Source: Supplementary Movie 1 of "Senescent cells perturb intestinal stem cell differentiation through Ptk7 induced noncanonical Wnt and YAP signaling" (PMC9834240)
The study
The authors grow mouse intestinal organoids from crypts of the small intestine and ask whether factors released by senescent fibroblasts affect intestinal stem cells, and through which signalling pathways. As part of this they image calcium in live organoids.

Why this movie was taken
It is part of the basic description of calcium in organoids with no stimulus added. It shows the crypt domain of one organoid. Lgr5-CreERT2, switched on with 4-OHT, drives the calcium sensor GCaMP6f (green, brighter when cytosolic calcium rises) and tdTomato (red, marks the expressing cells and does not report calcium) in Lgr5+ intestinal stem cells and their progeny. Green and red are overlaid in a single panel, so a cell with both looks yellow. Imaging was by spinning disc confocal; the methods describe z stacks with 2 µm steps every 10 s, made into projections. The printed clock runs from 00:00 to 11:50, which fits minutes:seconds at 10 s per frame (72 frames). Scale bar 30 µm.

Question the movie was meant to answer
What does cytosolic calcium do over time in the cells of an unstimulated crypt, and does it differ between cells?

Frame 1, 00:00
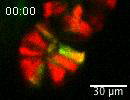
The crypt epithelium is a single layer of wedge-shaped cells, their narrow apical ends facing a small lumen and their broad bases facing the surrounding matrix. In crypts generally, slender Lgr5+ stem cells sit between Paneth cells, which supply niche signals, and their progeny move toward the villus-like region. Here tdTomato marks the recombined stem cells and descendants, arranged as a rosette around a dim centre. The unlabelled gaps probably hold Paneth cells or other unrecombined cells.

In epithelia like this, cytosolic calcium is kept low by pumps and typically rises when IP3 receptors release it from the ER, often sustained by entry across the plasma membrane. With no stimulus added, the movie asks whether these cells signal spontaneously, and whether they do so together.

At this moment calcium appears uneven between cells. One columnar cell has strong GCaMP6f signal along its length, highest relative to tdTomato at its luminal end, while its immediate neighbour and most of the rosette show little. A few thin profiles near the lumen and one beside the basal side are intermediate. The apical bias could be a real gradient or an overlapping cell in the projection. One frame cannot separate a transient from steadily high calcium or greater sensor expression.

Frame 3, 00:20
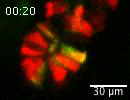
Calcium is falling in the luminal half of the bright columnar cell, probably the tail of a transient that began before recording. Its GCaMP6f signal drops at 00:10 and again by 00:20 to about half, while the basal half stays about as bright. GCaMP6f releases calcium within about a second, so a decline over 20 s should follow cytosolic clearance, probably by SERCA pumps refilling the ER and plasma membrane pumps exporting calcium.

The fall is centred on the luminal end, in line with the cell's own long axis, and weakens toward midcell. A dim strip with little tdTomato along its flank keeps its signal, so that strip is not what is fading. This favours a real apical calcium gradient, although a second cell overlapping the luminal half in the projection remains possible. The crypt has shifted slightly, but the steady base and flank argue against a focus change.

The thin profile between the lower rosette cells barely changes, and the other labelled cells stay low, so there is no sign of a crypt-wide wave.

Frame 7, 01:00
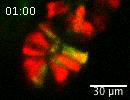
Calcium in the crypt has settled into a quiet interval: no labelled cell shows a clear rise or fall over these 40 s. In the bright columnar cell, the basal half keeps its high GCaMP6f signal, and the luminal half stops fading and holds near its 00:20 level. If the earlier drop was the tail of a transient, clearance has now reached a plateau above the neighbours' level, where leak and entry would balance pumping. The luminal half is now dimmer than the base, but it also carries less tdTomato. Part of that resting difference is therefore probably the amount of labelled cytoplasm rather than calcium.

The thin intermediate profiles near the lumen and between the lower rosette cells only flicker, and the tdTomato-rich neighbours stay low. The difference between cells therefore persists for a minute, which fits different resting calcium or sensor expression. Low GCaMP6f in the quiet cells does not yet show that they can report a rise, since none has flashed.

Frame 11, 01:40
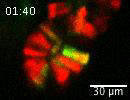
Calcium now rises again in the luminal half of the bright columnar cell, the first clear spontaneous onset in this crypt. GCaMP6f creeps up slightly to 01:20, jumps by 01:30 and is a little higher at 01:40, about twice its 01:00 level. The rise is strongest at the luminal end and fades past midcell, while the basal end changes little. Neighbouring cells hold steady, so a focus change is unlikely. A second rise in the same place as the opening decline supports reading that decline as a transient and suggests repeated activity.

An apical rise within one cell is plausible. In other polarized epithelia, such as pancreatic acini, IP3 receptors sit in the apical part of the cell, and weak stimuli give local apical calcium signals (PMC2887489). That may apply here, but an overlapping second cell remains possible.

The thin profile beside the lower rosette cell brightens at 01:30 and is nearly back to its starting level by 01:40, probably a short transient of its own. The tdTomato-rich neighbours stay low, so the rise does not spread through the crypt.

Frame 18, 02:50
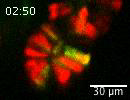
The bright columnar cell is now producing repeated calcium transients, not one prolonged rise. Its luminal GCaMP6f falls to about half by 01:50, climbs steadily through 02:00 and 02:10 to a new peak at 02:20, dips at 02:30, fully recovers at 02:40 and is low again at 02:50. The falls take about 10 s, so clearance is faster than the opening decline suggested, whereas the rise to 02:20 took 30 s. A slow build-up before a peak is what calcium-induced recruitment of IP3 receptors would give, with SERCA refilling between events, but closely spaced smaller releases could look the same at 10 s per frame. The basal half remains nearly steady, so either the oscillation is confined apically or two cells overlap.

The thin profile beside the lower rosette cell gives its clearest transient yet at 02:20, strongest toward the lumen and gone by 02:30. It peaks in the same frame as the columnar cell, but stays at baseline through that cell's 02:40 peak, so coupling is unproven. The tdTomato-rich cells between them stay low, arguing against a spreading wave.

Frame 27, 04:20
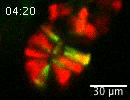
Spontaneous calcium transients now appear in several crypt cells, in combinations that change from frame to frame. Luminal GCaMP6f in the bright columnar cell is high from 03:10 to 03:40, low at 03:50 and 04:00, spikes strongly at 04:10 and has largely cleared by 04:20. The thin profile beside the lower rosette cell peaks at 03:10, fades by 03:40 and fires again at 04:20. A slender profile along a tdTomato-rich wedge cell on the opposite side of the rosette also brightens weakly at 03:10 and 04:20. A dim patch across the lumen builds to 03:30, fades, and returns at 04:10.

The luminal tip of the columnar cell's tdTomato-rich neighbour flashes at 03:40 and again at 04:10, so this quiet cell can probably report calcium, unless a thin cell overlaps it. At 04:20 the thin cell across the lumen, steady until now, lights up at its luminal end just as the columnar cell and the patch fall.

Luminal rises in several cells make apical release more likely. At 04:10 three cells rise together, so local paracrine triggers such as ATP remain possible, but the other active cells stay low then, which favours mostly cell-autonomous release, probably through IP3 receptors.

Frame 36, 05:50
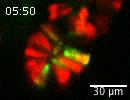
The bright columnar cell enters a sustained calcium rise while its neighbours keep firing brief transients. Its luminal GCaMP6f is high again by 04:30 and stays well above its troughs through 05:50, brightest at 04:50–05:00 and 05:40 with only a shallow dip at 05:10. Continued IP3-driven release supported by calcium entry could hold it up, though closely spaced spikes may merge at this sampling rate. At 05:20–05:30 the basal half also brightens, its first clear rise, and it settles by 05:40 while the luminal end is still bright. A calcium rise that sometimes reaches the base fits one cell better than two overlapping ones.

The thin profile beside the lower rosette cell drops by 04:30 and then spikes at 04:40, 05:30 and 05:50 with lower signal between, so it fires several times during the columnar cell's plateau. This weakens the hint of coupling from their shared peak at 02:20.

The thin cell across the lumen is back to baseline by 04:30. The tdTomato-rich neighbour's luminal tip is bright at 04:30–04:40 and again at 05:50. The patch across the lumen gives its strongest flash at 05:00, gone within 10–20 s, probably the luminal end of another cell. Most tdTomato-rich cells remain quiet.

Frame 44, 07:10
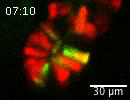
The bright columnar cell keeps its calcium raised, interrupted by a single brief trough. Luminal GCaMP6f is high at 06:00–06:10, falls sharply at 06:20, is back by 06:30 and stays high through 07:10. One 10 s dip with full recovery shows that clearance is still fast, so the plateau probably needs ongoing release and entry. The basal half shows no matching dip or sustained gain, so this activity is again mainly luminal.

The tdTomato-rich neighbour's luminal tip stays raised from 05:50 to 06:10, gives its strongest flash so far at 06:20, reaching partway down the cell's flank, is dark by 06:30 and rises again at 07:00. It is therefore a repeatedly active cell, though a thin overlapping cell remains possible. Its flash falls in the columnar cell's trough, whereas at 03:40 and 04:10 both were high, which argues against fixed coupling.

The thin profile beside the lower rosette cell is low at 06:00, climbs to a peak at 06:30–06:40, drops at 06:50 and climbs again by 07:10, while the columnar cell stays high. The patch across the lumen brightens at 06:00 and fades by 06:20.

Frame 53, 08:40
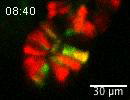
The crypt keeps producing asynchronous calcium transients, and the bright columnar cell leaves its sustained phase for a more fluctuating one. Its luminal GCaMP6f eases to an intermediate level from 07:20 to 07:50, peaks at 08:00, falls at 08:10 and 08:20, and partly recovers by 08:30–08:40. The return of 10 s drops suggests that release is now failing between events, with clearance still fast. The basal half changes far less.

The thin profile beside the lower rosette cell now alternates almost frame by frame: low at 07:30, high at 07:40, low at 07:50, high at 08:00, then weaker with a smaller peak at 08:30. Its transients therefore last less than about 20 s, and frames 10 s apart probably miss some. It swings while the columnar cell holds level at 07:30–07:50, so their shared peak at 08:00 does not show coupling.

The thin cell across the lumen brightens modestly at 07:40 and is quiet by 07:50. The patch beyond the dark gap rises weakly at 07:20–07:30, again at 08:20, is gone at 08:30 and stronger at 08:40, when the slender profile along the wedge cell opposite also lights up. Such changing combinations fit mostly cell-autonomous release, probably through IP3 receptors.

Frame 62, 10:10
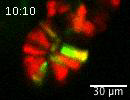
The bright columnar cell clears calcium and then fires two strong transients, and the second reaches its base. Luminal GCaMP6f is low at 09:00 and 09:10, surges by 09:20, declines through 09:40, drops at 09:50 and jumps again by 10:10 to one of its strongest peaks. The 09:20 surge extends to midcell and leaves the base unchanged, whereas at 10:10 the base brightens too, as it did at 05:20–05:30. This favours one cell whose calcium rises most at the apex and sometimes extends to the base. Probably, larger or longer IP3-driven release recruits more of the ER.

The thin profile beside the lower rosette cell stays high from 09:00 to 09:30, is low at 09:40–09:50, high at 10:00 and weaker as the columnar cell peaks, again out of step. The tdTomato-rich neighbour's luminal tip flashes at 09:00, is back down by 09:10, and gives smaller rises at 09:30, 09:50 and 10:10. The slender profile along the opposite wedge cell is active at 08:50–09:00 and 09:50, and the thin cell across the lumen rises modestly at 10:00. The patch beyond the dark gap brightens at 09:00 and 09:30. At least six profiles are now active, yet they never all rise together.

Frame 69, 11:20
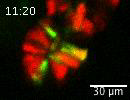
The active crypt cells keep cycling calcium on separate schedules, and at 11:20 the thin cell across the lumen fires just as the bright columnar cell clears. That thin cell rises at 10:40, is back to baseline by 10:50, then gives its strongest flash at 11:20. With its modest rise at 10:00, its last three events are 40 s apart, so it is firing more often than in the first ten minutes. It tends to fire when the columnar cell is low, as at 04:20 and now, but 10:40 is an exception, so this hints at a link without showing one.

The columnar cell's luminal GCaMP6f eases from its 10:10 peak to 10:30, recovers by 10:40, is high at 11:00 and 11:10, then drops within 10 s. Its base stays below the 10:10 level even while the apex is bright, so a strong luminal signal alone does not bring the base in.

The thin profile beside the lower rosette cell peaks at 10:20, 10:40 and 11:20, with lows at 10:30 and 11:00. It rises with the columnar cell at 10:40 but opposes it at 11:00 and 11:20, favouring independent, probably IP3-driven release. Most tdTomato-rich cells remain quiet, so activity differs strongly between cells within this labelled population.

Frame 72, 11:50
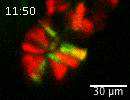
The crypt ends the recording still firing out of step. The bright columnar cell raises luminal calcium again by 11:30, holds it at 11:40 and eases by 11:50, while the thin profile beside the lower rosette cell declines over those 30 s. The thin cell across the lumen clears by 11:30 and fires again at 11:50, continuing its more frequent late activity.

The tdTomato-rich neighbour's luminal tip flashes at 11:50. Its stronger flashes fell at 03:40, 06:20, 09:00 and now 11:50, but it also rose at 04:10, 04:30, 05:50–06:10, 07:00 and 09:30, so it has no regular slow cycle. Its first rise came only after three and a half minutes, and the thin cell across the lumen was silent until 04:20. Activity was therefore sparse at the start and recruited more cells during imaging. Fluctuating IP3 production could do this, and so could a response to the imaging light. The signal tapers along this cell's flank, so a thin overlapping cell remains possible.

Over 12 minutes, unstimulated cells show spontaneous, mainly luminal transients with irregular, cell-specific timing, no crypt-wide wave, and many labelled cells quiet.

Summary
The crypt epithelium surrounds a small lumen with wedge-shaped cells, and a subset of them raises cytosolic calcium spontaneously. At 00:00 one columnar cell already shows high GCaMP6f signal. Its luminal half dims by 00:20, stays quiet to about 01:20, then rises by 01:40. From then it fires repeatedly, with a sustained phase from 04:30 to about 07:10 broken by a brief trough at 06:20, and strong surges at 09:20 and 10:10. Its base brightens clearly at 05:20–05:30 and 10:10. The thin profile beside the lower rosette cell pulses from 01:30 to the end, at intervals of 20–70 s. The tdTomato-rich neighbour's luminal tip is silent until 03:40, then rises often and irregularly, most strongly at 06:20. The thin cell across the lumen fires first at 04:20 and most often after 10:00, most strongly at 11:20. A patch beyond the dark gap and a slender profile along an opposite wedge cell give weaker flashes, as at 05:00 and 09:50. Most tdTomato-rich cells stay quiet. Release from the ER through IP3 receptors, with pump-driven clearance often within about 10 s, probably underlies these transients, but the movie does not test it.

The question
Unstimulated crypt cells do differ. Some produce repeated, brief, mostly luminal calcium transients with irregular timing, while most labelled cells show none. Frames 04:10, 04:20, 08:40 and 11:20 show different combinations of active cells. A wave crossing the crypt within one frame should appear as all cells rising together, and this never happens. Independent pacing of neighbouring cells is known from the fly intestine, where progenitors, enteroendocrine cells and enterocytes oscillate separately (PMC9450890). The movie answers clearly that spontaneous activity exists and varies over time. It answers only partly how cells differ: resting GCaMP6f levels depend on sensor expression as well as calcium, thin cells may overlap in projection, and most quiet cells never prove they can report a rise. Sampling every 10 s misses fast events, and the brightest peaks reach the display limit, so their sizes cannot be ranked. One crypt cannot establish typical rates, and the labels do not separate stem cells from progeny.

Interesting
First, transients concentrate near the lumen, and the columnar cell's base joins only sometimes (05:20–05:30, 10:10), not in every strong surge (09:20). Release may start apically and recruit more ER under some conditions. I am moderately sure of the bias, less sure that one cell explains it. Faster single-plane imaging with a membrane label and IP3 receptor staining would test this.

Second, activity is sparse in the first three minutes and then recruits more cells, while quiet cells keep a steady signal, so focus or brightness drift is unlikely to explain it. It may be chance in one crypt, or the imaging itself: light exposure alters gene expression in intestinal organoids even at low dose (PMC11567556). The pattern is fairly clear, its cause unknown. Recordings at several light doses, and after a dark pause, would separate these.

Third, the most active profiles are slender and have high GCaMP6f relative to tdTomato, while broad tdTomato-rich cells are mostly quiet. Detectable sensor is not enough, since a thin profile beside the lumen with intermediate GCaMP6f stays flat throughout. Activity may mark a cell state or secretory type, or partly sensor expression. Ionomycin calibration, then staining the same cells for Lgr5, lysozyme, chromogranin A and DCLK1, would separate these explanations.

